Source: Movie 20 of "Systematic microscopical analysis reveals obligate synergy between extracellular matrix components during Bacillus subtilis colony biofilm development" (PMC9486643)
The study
The authors use time-lapse confocal microscopy to follow colony biofilms of B. subtilis NCIB 3610 growing on MSgg agar at 30 °C, and compare them with mutants lacking individual extracellular matrix genes.

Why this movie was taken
It belongs to a set imaging the biofilm-agar interface from below, in a region just interior to the zone where single-layer cell chains expand. The strain is a sipW deletion; SipW is the signal peptidase that processes the matrix proteins TapA and TasA for secretion. About 20% of founding cells express GFP constitutively (bright) and 80% are unlabelled, so that chains stand out by contrast; dark areas may therefore be unlabelled cells or no cells. Single greyscale panel, 10x objective. The printed clock gives time since cell deposition, from 12 h to 26 h 42 min, with frames apparently about 18 min apart. Scale bar 100 µm.

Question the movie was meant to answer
How does the biomass touching the agar behave over about 15 h in a biofilm lacking sipW, and does it move in any direction?

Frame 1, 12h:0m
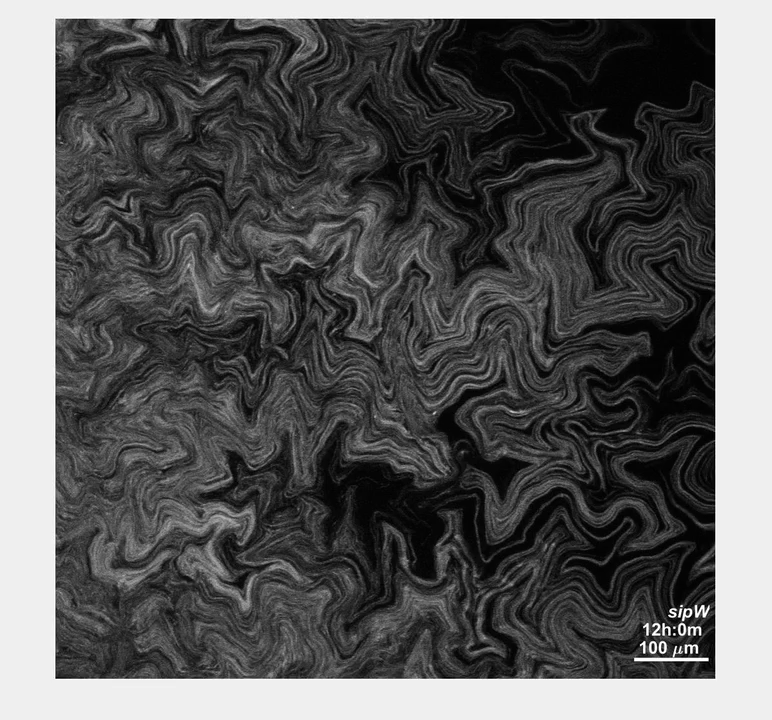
The basal layer of this colony is made of *Bacillus subtilis* chains, in which daughter cells stay joined end to end after division. Each chain lengthens along its whole length, so where neighbours and friction with the agar block its extension, it buckles and folds back on itself. Chains descended from GFP founders stay labelled, so the fine parallel strands and sharp hairpins record this compressed growth.

In the wild type, cells also secrete a matrix of exopolysaccharide, TasA fibres with TapA, and the BslA surface protein. Without SipW, TasA and TapA cannot be processed normally, while the other components are presumably still made. The experiment therefore asks whether the basal biomass can hold together and move as a connected sheet without proper TasA–TapA fibres.

At 12 h, chains are already tightly folded across most of the field. On one side they are packed into a dense, blurred mat, probably several layers deep; on the other, individual strands remain distinct and loop around dark gaps, which may hold unlabelled chains or bare agar. This gradient suggests that the older interior lies on the dense side and the expanding edge toward the sparse side. A single frame cannot yet show movement.

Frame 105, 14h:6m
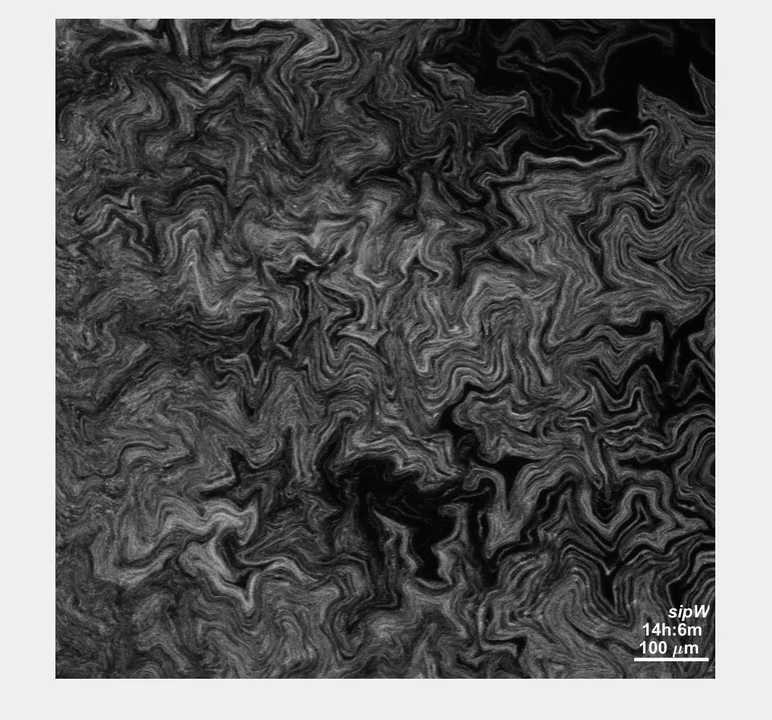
The chains toward the sparse side are still elongating under confinement, so this part of the basal layer keeps buckling and creeps outward, while the older, dense interior has nearly stopped. Over these two hours, gently rounded folds near the sparse side tighten into sharp V-shaped kinks, their labelled bundles crowd together, and dark gaps narrow: unlabelled or empty area in this outer third falls from about 35% to 20%. Most of this reshaping comes in the first hour or so. In the interior, the same individual folds can be recognised in nearly the same places.

Growth near the expanding edge probably adds length faster than friction and neighbours allow it to spread, whereas interior cells probably grow more slowly or put new biomass into upper layers, out of view. Many narrow dark bands bend in step with the labelled strands beside them, so they probably contain unlabelled chains rather than bare agar.

Displacements differ between neighbouring folds, but they are not random: relative to the interior, roughly three-quarters of the outer layer moves toward the edge, by about 5 µm on average and up to about 15 µm in places. This looks like uneven pushing by local growth rather than a sheet moving as one.

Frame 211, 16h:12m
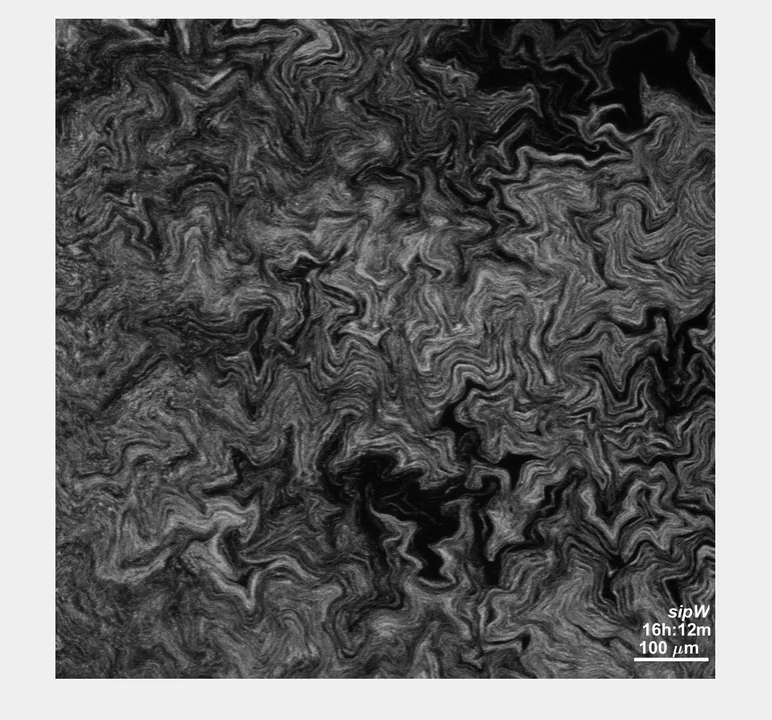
The basal layer is now close to locked in place. Chains nearer the sparse side still add some length, but it goes mainly into crumpling existing folds and filling dark bands rather than spreading. The large V- and W-shaped folds keep their positions, while their limbs sharpen and pick up smaller kinks. For example, a once fairly smooth labelled bundle bordering the dark region near the edge becomes finely wavy. The change is gradual and weaker than before, suggesting that basal growth is slowing or that new biomass is going into layers above.

The broad dark patches largely keep their outlines although compressed chains surround them. Bare agar should let those chains buckle inward, so these patches probably hold mostly unlabelled clones.

In the interior, strands take on a grainier texture without moving away. Their chains may be fragmenting or tilting off the agar; fine detail stays about as sharp as before, which argues against a large focus change. The outward creep of the outer folds relative to the interior has fallen to about 2 µm over the interval. Beyond that, the whole field shifts together by only about 3 µm, which could be stage drift.

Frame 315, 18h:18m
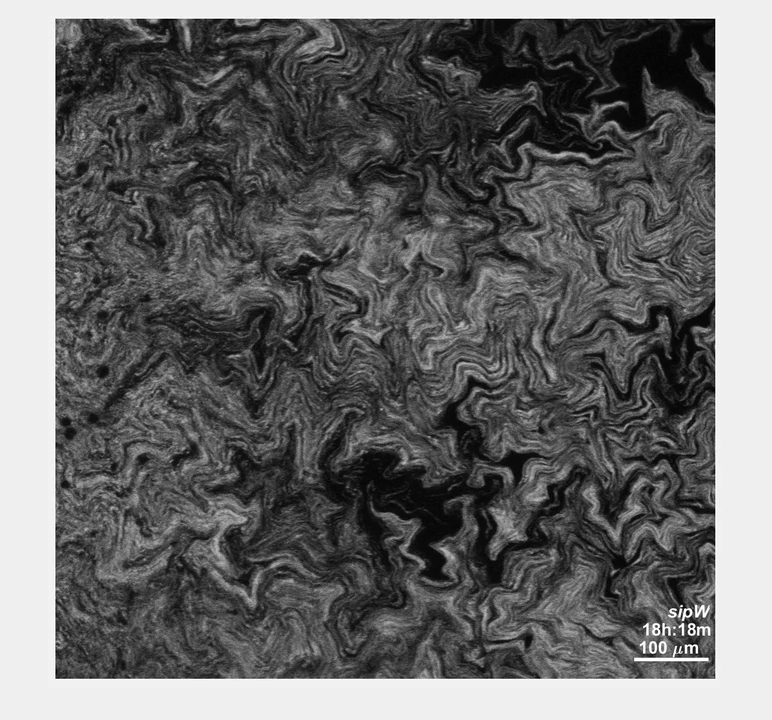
The folded chains toward the sparse side have now essentially stopped moving relative to one another. The sharp V- and W-shaped folds and the dark patches between them keep their places and outlines, and chains that are already fully packed hold each other in position. Labelled signal there still rises a little as the thinner dark bands fill in, so growth into the agar-facing layer has slowed rather than ended.

The new activity is in the older interior, where the basal layer is opening small, round gaps in its labelled biomass. A few faint spots appear within the first hour, then more follow and darken, reaching roughly 10–15 µm across. Unlabelled chains would form bands that bend with their neighbours, whereas these spots are compact and interrupt the strand texture, so cells have probably been lost, lifted off the agar or dimmed there. Local lysis or small fluid-filled pockets could each do this, and the movie cannot separate them.

Around them the interior grows grainier, which supports local loss of chain order over a simple focus change. Interior and outer folds shift together by about 4 µm, to within a micrometre or so, so this small common motion could be stage drift and is not evidence of a flow.

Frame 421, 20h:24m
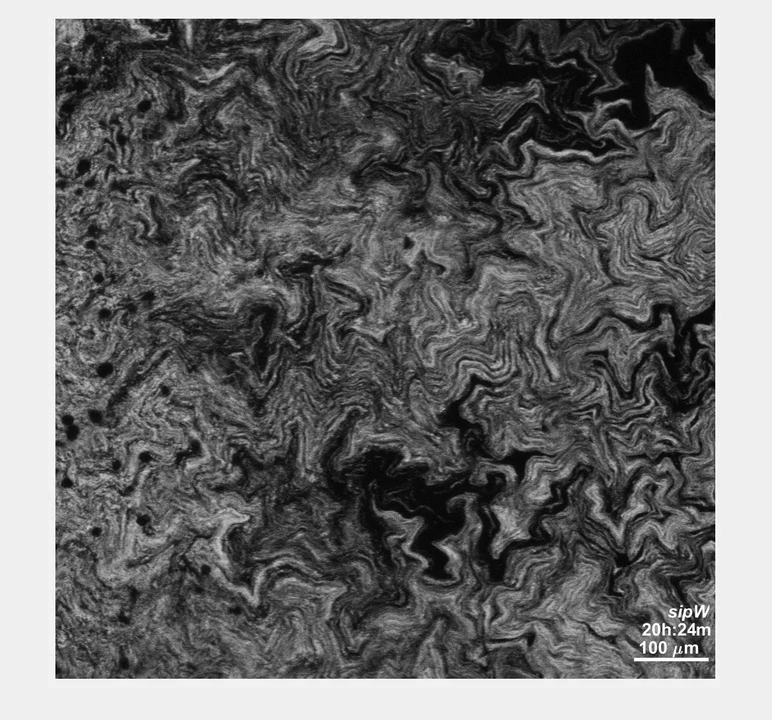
The older interior keeps losing labelled contact with the agar at discrete points, and the affected zone now reaches farther toward the edge. Existing holes mostly darken and widen in place, the largest reaching about 20 µm. New ones appear steadily over the two hours, extending the zone by very roughly 100 µm toward the sparse side. Because individual holes keep their places among the neighbouring folds, this is a spreading change of state, not a flow of biomass. It probably follows local age, nutrient depletion or thickness, all of which should be more advanced in the interior. One angular gap at a fold junction, far ahead of this zone, also enlarges and darkens, so position in the colony is not the only influence.

The rounded outlines fit small fluid pockets or patches of detached cells, but local lysis remains possible. Some new holes develop in existing dark bands between folds, perhaps where the packing is weaker. Around them the interior texture becomes patchier and its labelled biomass brightens by about 15%, through denser packing or more GFP per cell, while its larger folds remain recognisable.

Toward the edge, folds and dark patches barely change. The whole layer, edge and interior alike, shifts by about 4 µm, so any common movement cannot be told from stage drift.

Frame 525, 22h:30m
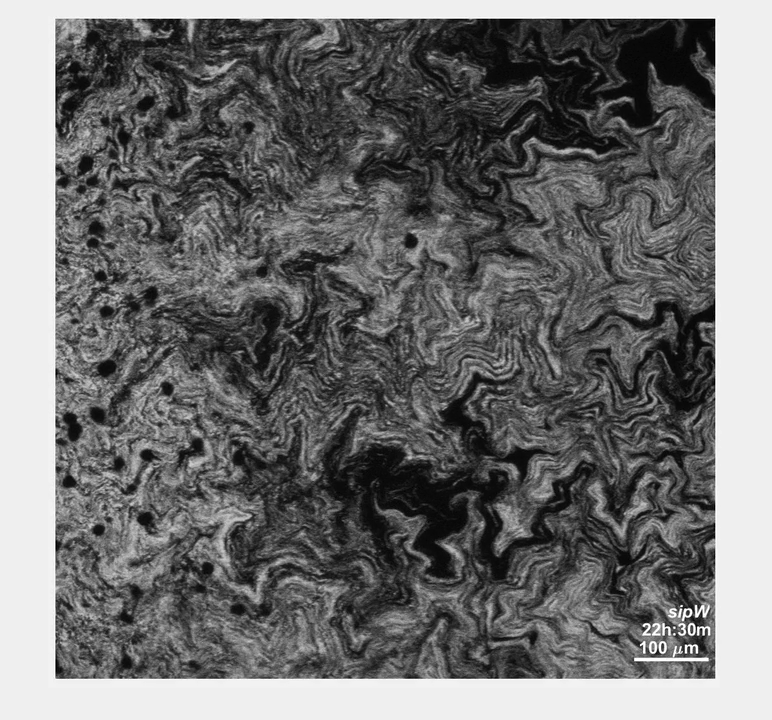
The basal layer keeps losing labelled cell contact at discrete points, and several new holes are maturing well ahead of the interior cluster. The clearest, about 200 µm from the nearest small hole and roughly 350 µm ahead of the mature interior ones, begins as an angular gap between folds and rounds up steadily to about 20 µm. Two fainter spots between it and the interior also darken into holes. The oldest holes widen more slowly, typically by 1–3 µm, although some younger interior ones still add about 5 µm.

The rounding favours a fluid-filled or pressurised pocket pushing chains aside, since simple lysis would more likely leave an irregular gap; neither is proven. The isolated holes also refine my earlier picture of a spreading zone: the interior is most prone, but local packing defects probably decide where holes start. Deep in the interior, two neighbouring holes lose the last labelled bridge between them and join into one dumbbell-shaped hole, so the wall of chains between holes can give way.

Interior labelled biomass brightens by a further 15% or so between holes, perhaps from denser packing. Folds elsewhere stay locked. The shift of about 4 µm is shared field-wide, fitting stage drift, so there is still no convincing directed movement.

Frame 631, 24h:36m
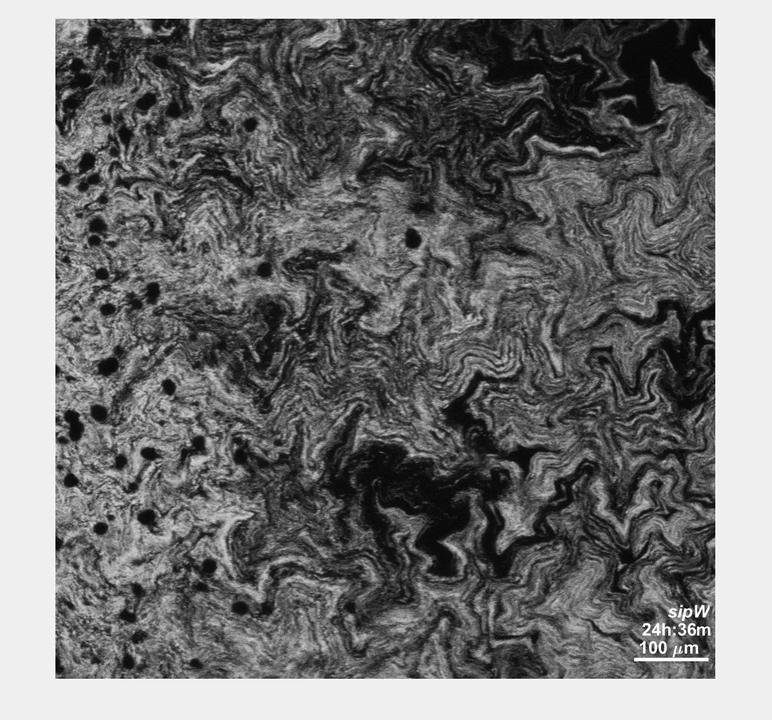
The basal layer is still opening holes at isolated weak points while the packed folds around them hold still. The two faint spots ahead of the interior cluster have become clear dark holes about 15–20 µm wide, and the most advanced one has become slightly oval and grown to about 25 µm. A new spot is darkening along a fold roughly 100 µm edgeward of the nearest interior holes, again where packing may be weak. Older holes still widen, but only by about 2 µm over the interval, so each probably grows until surrounding chains resist or its driving pressure or local cell loss subsides.

Apart from the one pair that has joined in the interior, holes keep separate, smooth outlines rather than merging into a tear, so the layer does not appear to be pulled apart from the sides. Interior labelled biomass again brightens slightly, consistent with denser packing, though more GFP per cell would look similar.

Displacements are about 4 µm and nearly equal from interior to edge, too uniform to separate from drift. The basal layer of this *sipW* mutant therefore stays crumpled and locked in place, showing no convincing collective movement.

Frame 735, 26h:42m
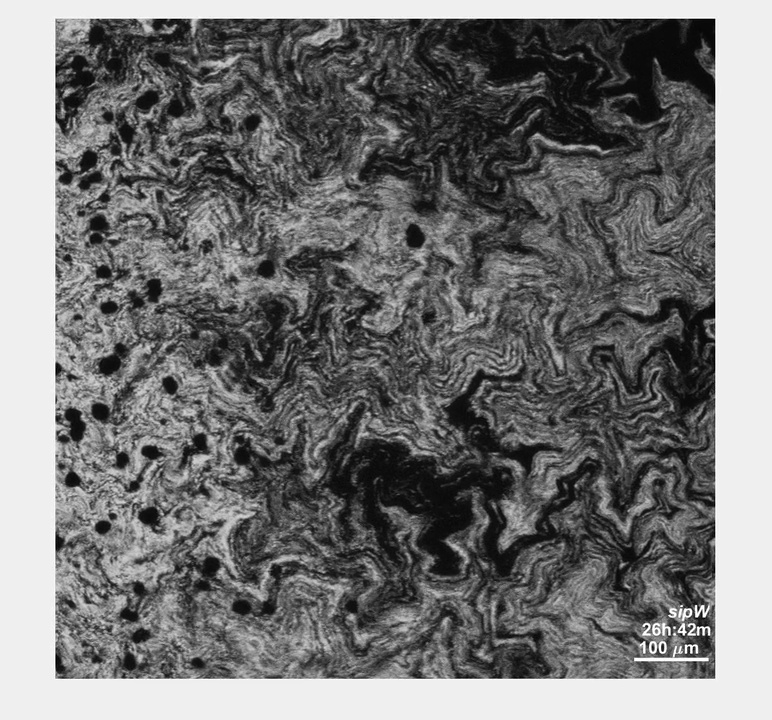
The basal layer is still producing discrete holes at new weak points while its folds stay locked. Several small spots darken gradually along dark bands and at fold bends just edgeward of the interior cluster, and one appears deeper in the folded region, roughly 110 µm from the most advanced hole. That hole keeps expanding, from about 25 to nearly 30 µm, whereas most older ones widen by only 1–2 µm and stay separate. This again suggests that weak packing sets where a hole starts and surrounding chains limit it, whether the cause is fluid pressure, detachment or cell loss.

Interior holes and folds near the edge shift together by 3–4 µm, partly toward the edge and partly along it. The interior does not advance faster than the edge, so nothing here shows it pressing outward; stage drift or a slow slide of the whole layer would look the same.

Over nearly 15 hours, the *sipW* mutant's agar-facing biomass first crumpled, with a short outward creep of its outer folds, then jammed and became perforated, without convincing sustained directed movement. Linking this to missing TasA–TapA fibres requires the wild-type comparison.

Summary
The basal layer is made of *B. subtilis* chains that lengthen throughout while neighbours and agar friction confine them, so growth is converted into buckling; friction-driven buckling of growing chains is known in another *B. subtilis* strain (PMC6533293). From 12 h to about 16 h, chains toward the presumed edge tighten rounded folds into kinks and creep outward relative to the denser interior, by about 5 µm in the first two hours and 2 µm in the next two. By 18 h the folds are nearly jammed: their pattern persists, and labelled signal near the edge levels off by about 20 h, suggesting that little net growth now enters this layer. New biomass may go into layers above, out of view.

From about 17 h, the interior opens round gaps in its labelled biomass. These increase by 20 h 24 min, and by 22 h 30 min isolated ones are clear far ahead of the main cluster. By 26 h 42 min many are 15–30 µm wide; one interior pair has fused, yet most remain separate. Local detachment, fluid pockets or lysis could cause them. Interior GFP also brightens. *sipW* cells presumably lack normal TasA–TapA fibres, but this movie alone cannot show which behaviours depend on them.

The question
The movie answers this partly. The agar-facing biomass crumples, with a brief uneven outward creep of its outer folds (12 h to 16 h 12 min), then holds its fold pattern while becoming perforated (to 26 h 42 min). No large directed flow appears.

A small common shift runs through the whole movie: interior and edge both move at about 1.5–2 µm per hour, diagonally, with a component toward the sparse side and a similar one along the edge. Between 20 h 24 min and 26 h 42 min it adds up to roughly 10–13 µm everywhere. Its uniformity fits stage drift, though slow sliding of the whole layer is possible. "Locked" therefore describes chains relative to one another. By contrast, in this study's movie of a *bslA* mutant, biomass first moves outward and then reverses toward the interior, at up to about 8 µm per hour, with clear differences across the field. A fixed agar landmark and the wild-type movie are needed.

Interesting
1. *Round holes start at scattered sites and their widening slows with age.* Pressurised fluid pockets resisted by packed chains could explain this, as could local detachment or lysis. A few similar round holes also appear in the *bslA* movie, so they may not be peculiar to losing SipW. I am confident about the holes, but not the cause. Z-stacks with a membrane dye, a dead-cell stain and a fluorescent tracer in the agar would separate these options.

2. *Interior GFP brightens as holes form, rising by roughly two-thirds between about 16 h and 26 h 42 min, while the edge is flat after 20 h.* Cells may be packing more tightly or accumulating GFP as division slows; better oxygen supply for GFP maturation is also possible. The brightening is clear, its meaning uncertain. High-magnification cell counts with a second constitutive reporter would help.

3. *Large folds acquire finer kinks while the main dark patches persist.* Chains probably buckle again within a jammed framework, and the patches may be unlabelled clones that resist invasion. I am moderately sure. Labelling the other 80% with a second colour and measuring fold wavelength on agars of different stiffness would test both.

